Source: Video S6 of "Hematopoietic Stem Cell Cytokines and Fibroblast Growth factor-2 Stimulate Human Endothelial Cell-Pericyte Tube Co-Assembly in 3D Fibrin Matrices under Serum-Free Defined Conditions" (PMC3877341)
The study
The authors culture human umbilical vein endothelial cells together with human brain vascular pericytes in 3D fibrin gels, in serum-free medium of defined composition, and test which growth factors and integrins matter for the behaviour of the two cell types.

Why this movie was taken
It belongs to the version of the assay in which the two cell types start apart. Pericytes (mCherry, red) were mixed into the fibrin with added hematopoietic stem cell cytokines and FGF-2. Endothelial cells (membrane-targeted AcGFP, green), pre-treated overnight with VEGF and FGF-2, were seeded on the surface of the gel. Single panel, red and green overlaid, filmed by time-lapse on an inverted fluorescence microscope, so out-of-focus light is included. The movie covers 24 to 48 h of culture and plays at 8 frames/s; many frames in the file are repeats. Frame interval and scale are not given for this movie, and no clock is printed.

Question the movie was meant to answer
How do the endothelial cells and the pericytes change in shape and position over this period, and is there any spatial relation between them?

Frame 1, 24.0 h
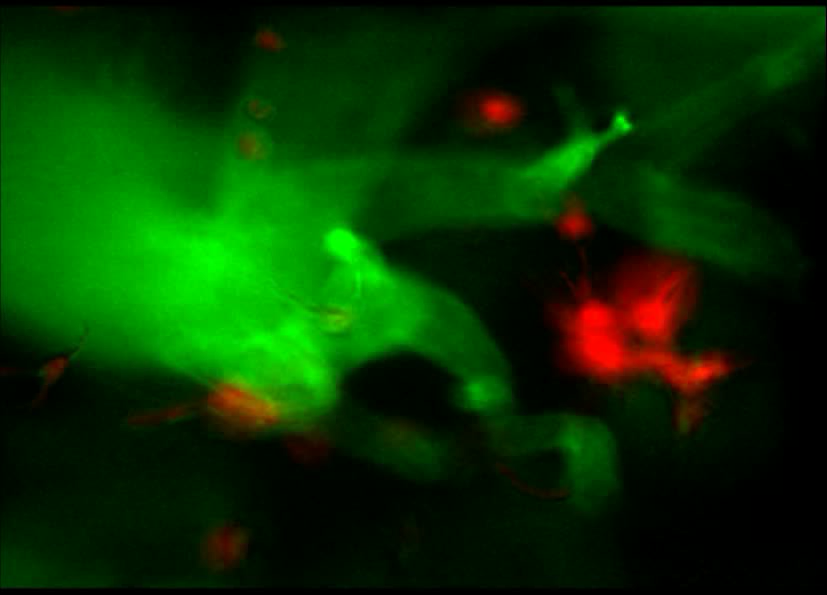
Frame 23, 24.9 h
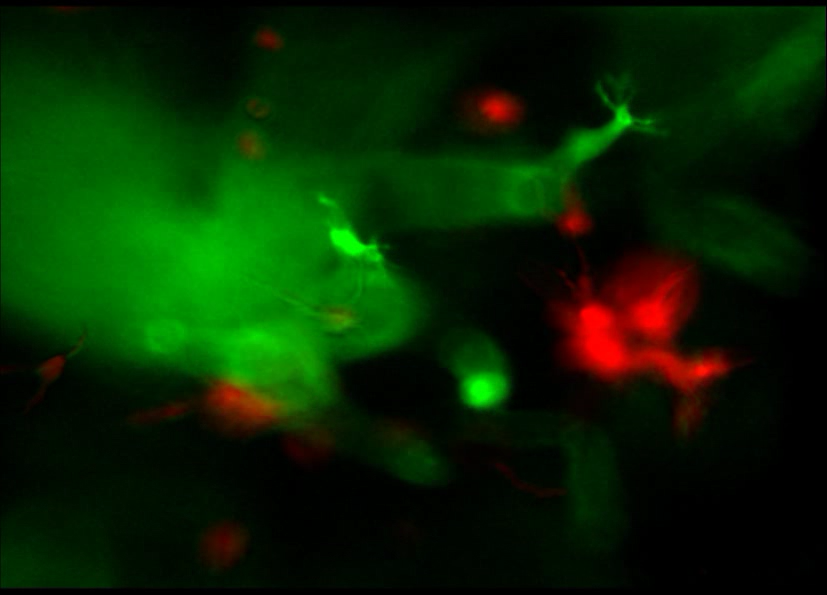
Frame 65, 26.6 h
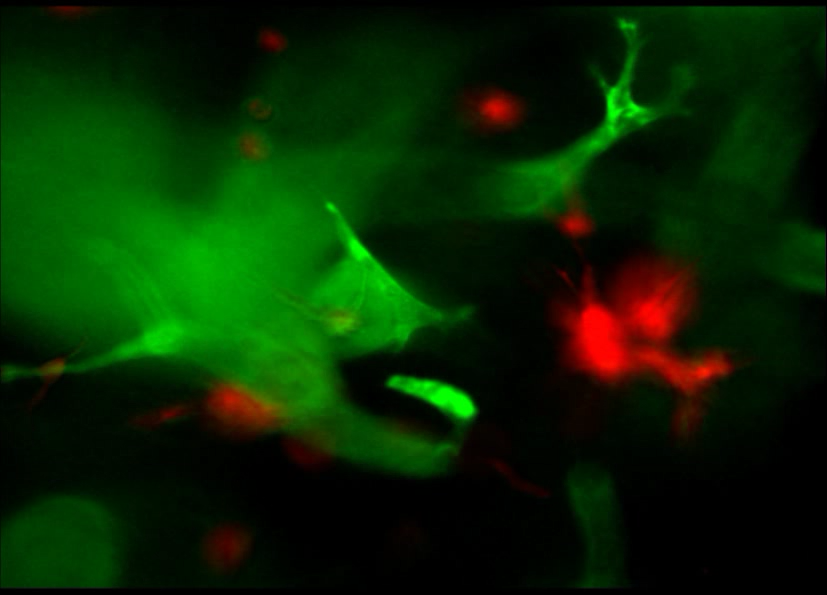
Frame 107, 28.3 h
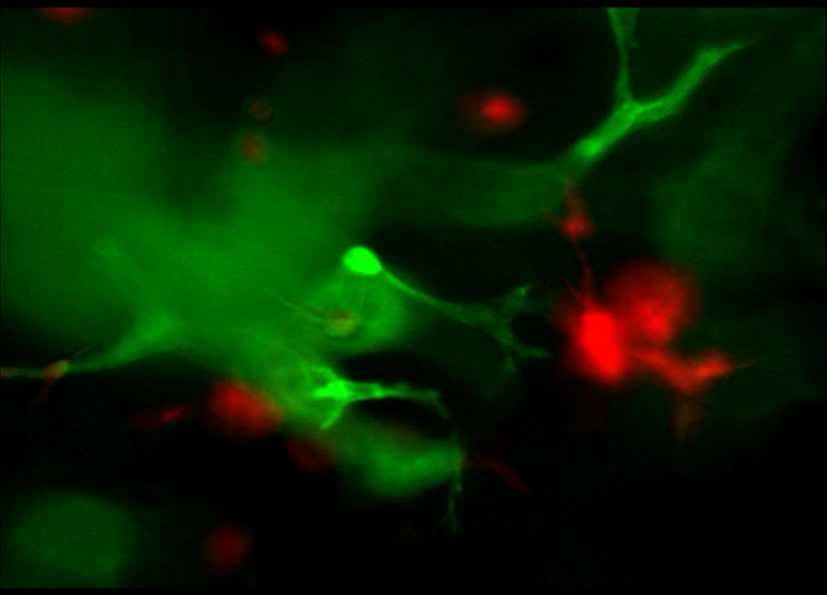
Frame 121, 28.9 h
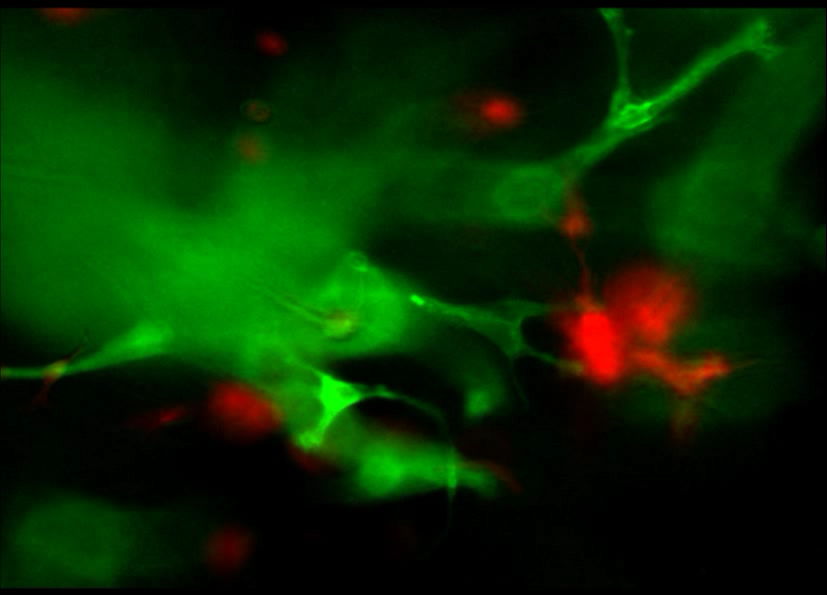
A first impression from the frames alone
Endothelial bodies repeatedly stop and round up at the same fixed point at the end of a curved track. Frames: the curved branch fades at 24.4-25.3 h, leaving a bright ball at its end. That cell leaves, yet a blunt end is back at almost the same place by 28.8 h. A bright body sits there again at 30.1, 33.6, 37-40.4 and 43.2 h, and a process grows back toward it at 48 h. Known: MT1-MMP proteolysis can leave matrix tunnels in related 3D cultures. Inference: the point may be the dead end of a tunnel or a stiff adhesion site, so the matrix, not one cell, stores the position. Focus changes could account for some of the fading and return.

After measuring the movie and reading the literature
Vessel-forming cells re-enter some paths they left
In one movie of vessel-lining cells in a fibrin gel, three hand-picked paths empty and are filled again along nearly the same course, which could be explained by tunnels left in the gel, whereas the reported "fixed stopping point" was fully empty only once, for about two hours.

The cause cannot be tested here: the movie has no fibrin label, depth or cell identity, and no movie blocks tunnel formation. A general tendency to re-use old paths is also not established. Counted by event, 68 of 106 new occupations fell mostly on visited ground after about 1 h of vacancy (controls 0.44-0.58), but after about 3.6 h only 51 of 98 did, no more than controls. The sister movie S5 does not clearly agree; the four mixed-start movies do at pixel level, where focus flicker could give the same result.

What is seen is narrower. Endothelial cells growing into the gel also pull back, and in three lanes that I chose by eye they came back along nearly the same course, four returns in all.

The first lane is the curved branch named in the finding. At 24-25.5 h it fades from 79 to 11 grey levels and leaves a bright ball at its tip; red-cell sharpness is steady, so this is not simple defocus. The ball spreads to the left and the site is empty at 26.5-28.7 h. A blunt end then comes down the same band and stops about 11 px from the first position. That is the only full vacancy. From 28.7 to 46.2 h the site is almost continuously filled, so the later 'arrivals' are a standing tip that brightens, is touched from the left, and from about 38 h links to the lower tube. The brightest point shifts over 30 px. A thin process of the first cell remained nearby and may itself have marked the place.

The second lane is clearer. A wide vertical tube withdraws from view by 27.8 h; the lane falls to 2.9 above its flanks, from 28.0, and then refills to 17.9 and 27.3 with nearly the same position and width. The third, at upper right, is emptied twice and re-taken twice within about 10 px at one measured column. Sprouts leaving the same tube end might do that without any memory.

Tunnels in the gel remain the best explanation. The source paper shows them in fixed fibrin (Fig 7A), and a review states that endothelial cells move within formed tunnels without further MT1-MMP activity. The primary paper it cites could not be opened, so it may already contain live re-entry. Figures 7, 9, 10, 11 and 12 of the source do not show lanes being emptied and refilled.

This is a modest live example of behaviour already expected in the field. Its practical use is a caution: a sprout in an old lane is not necessarily steering toward a pericyte.

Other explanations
1. Focus or depth change (about 20% for the lanes; about 40% for brightness changes at the site after 28.7 h). For: widefield haze; red sharpness varies about 2-fold, mainly after 33 h; it would also inflate the pixel test. Against: sharpness steady at 24-28.5 h; in the vertical lane the end travels rather than the lane dimming as a whole.
2. A persisting cell process marks the place (about 35% for the site). For: thin process through the gap, joining the returning bulb. Against: the bulb comes down the other, curved band; does not explain the vertical lane.
3. Parent tube geometry: a sprout leaving the same tube end naturally takes a similar course without any memory (about 25% for the upper-right route). For: each return starts at the same tube end. Against: blunt ends in the other two lanes.
4. Stiff site or left-over basement membrane (about 15%). For: such matrix is deposited in this system by 120 h (Figs 7, 10). Against: not shown at 24-28 h.
5. Pericyte attraction (about 10% at the site). For: the paper's suggestion. Against: no bright red cell there in the supplied overlays, by eye.
6. Division rounding for the first ball (about 10%): one body, not two, respreads.

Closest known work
Nearest opened paper: PMC9441561 (tunnel passages read): MT1-MMP makes matrix-free tunnels, and once formed, endothelial cells and tubes migrate and remodel in them independently of MT1-MMP (citing Stratman 2009b). Same principle. Left as new: only a live description, in one fibrin movie, of three lanes emptied and refilled within hours.
PMC3877341 (source, passages opened): fixed tunnels in fibrin, no live re-entry described.
PMC2714200 (Stratman 2009b): tried, not in the open collection, so whether it already shows live re-entry is unknown; this limits any novelty claim.
PMC6863948 (passages opened): rat cornea; empty basement membrane sleeves not re-used after 30 days' regression; cites tumour re-use after 7 days. Differs: in vivo, days, sleeves.
PMC3655287 (abstract opening only, in search results). PMC11560913 (opened; 'tunnel' found only in references).

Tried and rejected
- Separate arrivals at 30.1, 33.6, 37-40 and 43 h: rejected, near-continuous occupancy from 28.7 h.
- Stage drift as the cause: rejected, about 2 px SD.
- First upper-route profiles: line only grazed the route; replaced by column scans, of which x=680 and 710 are not used.
- General reuse across the field: pixel test positive; event test 68/106 and 71/117 above controls, but 51/98 not. Not established.
- Replication in S5: not clear.
- Physical scale: not given for S6, not transferred from S5.

